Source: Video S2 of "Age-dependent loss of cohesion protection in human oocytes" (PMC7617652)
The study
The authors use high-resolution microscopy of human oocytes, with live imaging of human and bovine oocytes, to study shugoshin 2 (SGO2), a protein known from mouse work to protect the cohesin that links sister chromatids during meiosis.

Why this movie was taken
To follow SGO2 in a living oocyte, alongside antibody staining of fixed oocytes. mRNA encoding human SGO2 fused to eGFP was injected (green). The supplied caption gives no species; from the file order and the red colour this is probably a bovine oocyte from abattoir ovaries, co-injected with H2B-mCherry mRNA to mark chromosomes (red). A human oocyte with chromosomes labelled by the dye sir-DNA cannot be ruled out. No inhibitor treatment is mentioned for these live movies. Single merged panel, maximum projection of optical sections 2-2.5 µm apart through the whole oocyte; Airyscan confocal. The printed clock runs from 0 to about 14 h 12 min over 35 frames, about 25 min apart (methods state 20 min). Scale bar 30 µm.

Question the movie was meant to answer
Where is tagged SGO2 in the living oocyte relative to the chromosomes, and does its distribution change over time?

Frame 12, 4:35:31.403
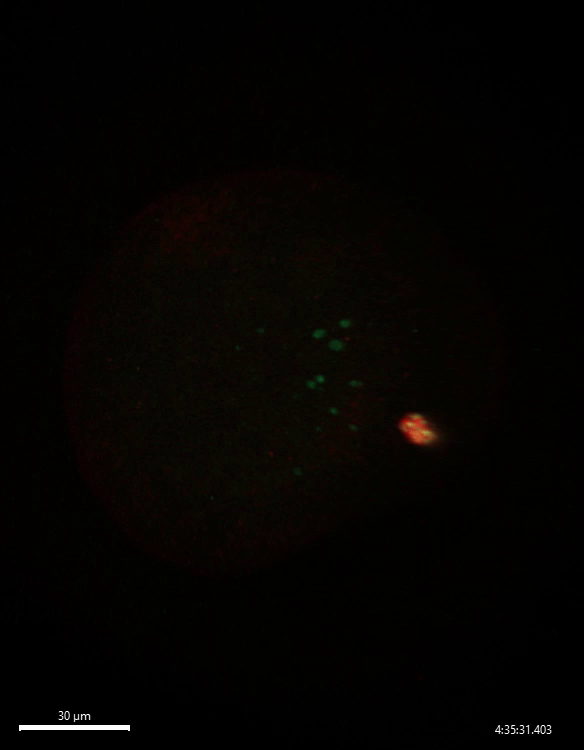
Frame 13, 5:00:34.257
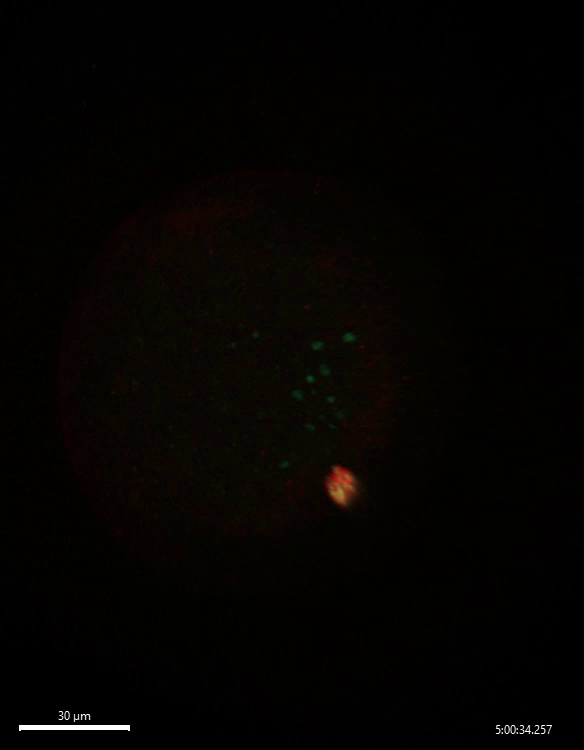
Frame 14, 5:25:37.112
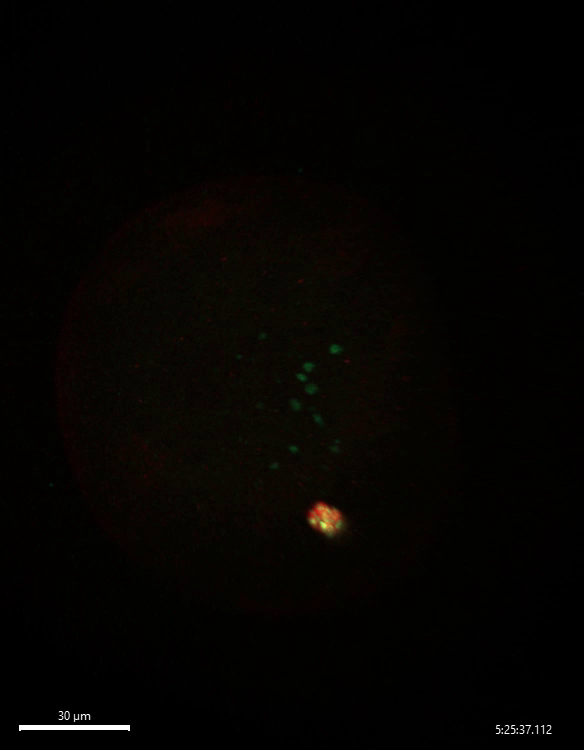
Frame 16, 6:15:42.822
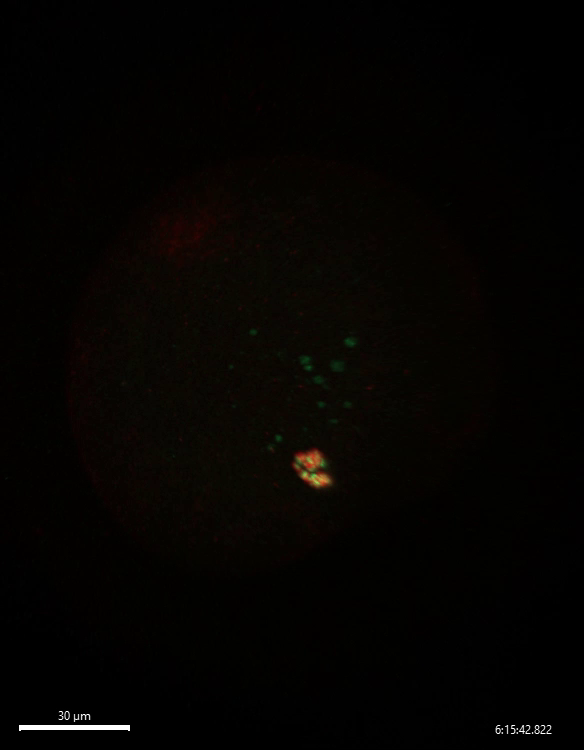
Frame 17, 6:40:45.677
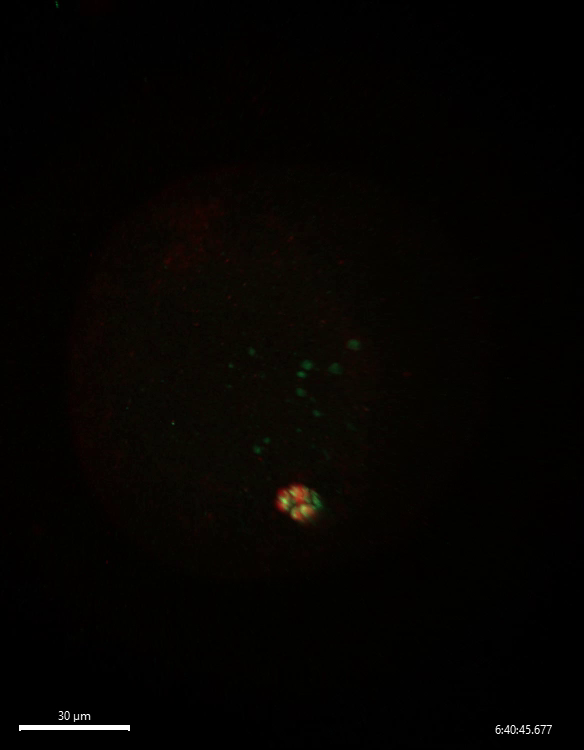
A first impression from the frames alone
A broad cortical bulge shifts from flank to flank, with chromosomes swept in when their own flank contracts, without polar body formation. Seen: from about 3:45 to 8:45 the faint cell edge swells and retracts by roughly 10-18 µm on different flanks, sometimes reversing in one 25-min step. The chromosomes move inward in several steps when the nearby edge draws in. No segregated chromatin enters any bulge. Known: travelling myosin contraction waves occur in starfish oocytes. Inference: an excitable cortical contraction wave may be running during an apparent metaphase, perhaps patterned by chromatin proximity. The 25-min sampling may alias a faster rhythm, and rolling of a non-spherical oocyte is an alternative.

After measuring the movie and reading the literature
Oocyte bulge swings side to side with chromosomes
In one live mammalian oocyte in meiosis, the chromosome side of the cell bulged alternately on two neighbouring flanks for about five hours, and the chromosomes moved in and out together with the nearby edge (13 of 13 time steps), without any polar body forming; the cause was not tested.

What cannot be tested comes first. The movie has no actin, myosin or Rho marker, no inhibitor and one frame per 25 min, and only one oocyte shows the behaviour. Cause, true period and generality are open.

What is seen is clear. An oocyte in meiosis I should stay nearly round until it pushes out a polar body. In this one, the side carrying the chromosomes changes shape strongly from about 3:20 to 9:10, while the opposite side hardly moves. The edge swings 14-19 µm on the active arc against about 3 µm opposite, at near-constant area. It is much quieter before and after.

The first reader described a shifting bulge. Measurement adds that it alternates: the upper flank is out at frames 12, 16 and 20, the lower at 14 and 18, and the flanks are in antiphase (r = -0.81). The peak period is about 100 min at every threshold and window covering the episode, but there are only 2.5 cycles, one window misses significance (p about 0.06), and a faster rhythm could be aliased.

The chromosomes move with their own flank in 13 of 13 steps of frames 9-22, eight of them inward (Spearman 0.86; best time-shifted control 0.41). Two results limit this. The coupling vanishes once the cell calms (frames 24-34). And the chromosomes moved 22-24 µm per step at frames 22-24, when the edge moved 6 µm at most, so internal flow or spindle forces also act. No chromatin segregates or enters a bulge.

Rolling is unlikely: a red cortical patch stays in place in 25 of 25 frames, the far edge is still and turned outlines mostly fit badly, though 3D rotation cannot be excluded fully from projections. Missing sections spoil only frame 35.

I infer a contractile cortex on the chromosome side. Chromatin organises a cortical cap whose protrusion needs myosin II in mouse eggs. The nearest result is small transient protrusions that receded in 3 of 16 spindle-less mouse oocytes. Starfish waves and mouse embryo waves differ in trigger or speed. A travelling excitable wave is not shown. Stress or a softened cortex is a serious contributor.

The paper uses the movie only for SGO2; its live-imaging figures crop to chromosomes. Video S1, the only other movie, shows a round cell that divides. What is left as new is the slow alternation with chromosome coupling, in one cell. The deciding test is membrane and myosin imaging every 1-2 min in injected and uninjected oocytes, with myosin inhibition.

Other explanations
1. Rigid rolling of a non-spherical cell. Against: between successive frames f10-21 the best in-plane turn still leaves 2.9-7.1 µm rms (unrotated 3.1-7.4); a red cortical patch stays upper left and brighter than both mirror sites in 25 of 25 frames f10-34; the far edge is still. For or open: one step (14>15) did fit better with a 90-deg turn; some small turns up to 12 deg are possible; full 3D rotation could not be tested because the movie is a projection. 0.04.
2. Missing sections, focus or display. For: frame 35. Against: background, core and far rim do not jump in f9-34. 0.02.
3. Stress, injection damage, phototoxicity or a soft cortex. For: one injected cell, no polar body, no repeat. Against: chromosomes stay as one mass, SGO2 signal rises, motion calms. No test possible; may be the origin of the unstable cortex. 0.4 as contributor.
4. Abortive polar body attempts. For: bulges on the chromosome side that recede. Against: no segregation and the chromosomes are not in the bulge. 0.2.
5. Chromosomes or spindle push the edge. For: lag-0 correlation gives no direction of cause. Against: chromosomes lie 19-33 µm from the nearest edge in f13-22, and their largest moves barely moved the edge. 0.08.

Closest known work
Nearest: PMC6168559 (opened, passages): mouse MI, spindle removed by nocodazole; 3 of 16 oocytes with cortical chromosomes made small transient protrusions that receded and never formed polar bodies. Same: receding bulge near chromatin, no polar body. Left as new: no drug reported for this movie, 14-19 µm swings, alternation between two flanks, chromosome coupling.
PMC3179692 (opened): mouse MII; chromatin-associated cap protrudes by myosin II even without a spindle, at egg activation. Differs: bulge over chromosomes, no alternation described in the passages read.
PMC5636809 (opened, passages): starfish travelling myosin II contraction wave set by Cdk1 decline. Differs: tied to cell-cycle transition; no anaphase here.
PMC8982894 (opened, passages): mouse embryo periodic cortical waves, elicited by softening; 150 to 80 s; under half of zygotes. Differs: far faster, embryo.
PMC7125192 (opened, passages): softened mouse oocytes are deformed with misaligned chromosomes, but deformations are stable over 1.5 h.
PMC3690527 (opened, passages): Cdc42 cap over chromosomes; protrusion at anaphase.
PMC9206115, PMC10569601 (abstracts only): Rho excitability in frog/starfish; shallow ingressions in C. elegans.

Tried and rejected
Missing sections: rejected for f1-34, accepted for f35. In-plane turn and 180-degree rolling about a horizontal axis: rejected by contours and the fixed red patch. Green-spot registration: inconclusive (match cost 6-10 px). Travelling wave from two PCs: phase not monotonic, unproven. Rhythm in f8-21: p about 0.06, not significant. Coupling in f24-34: absent. Chromosome y against flank difference over f9-23: only r = -0.41; step-wise f11-23 rho = -0.70, p = 0.011. Video S1 after f17: unusable display jumps.

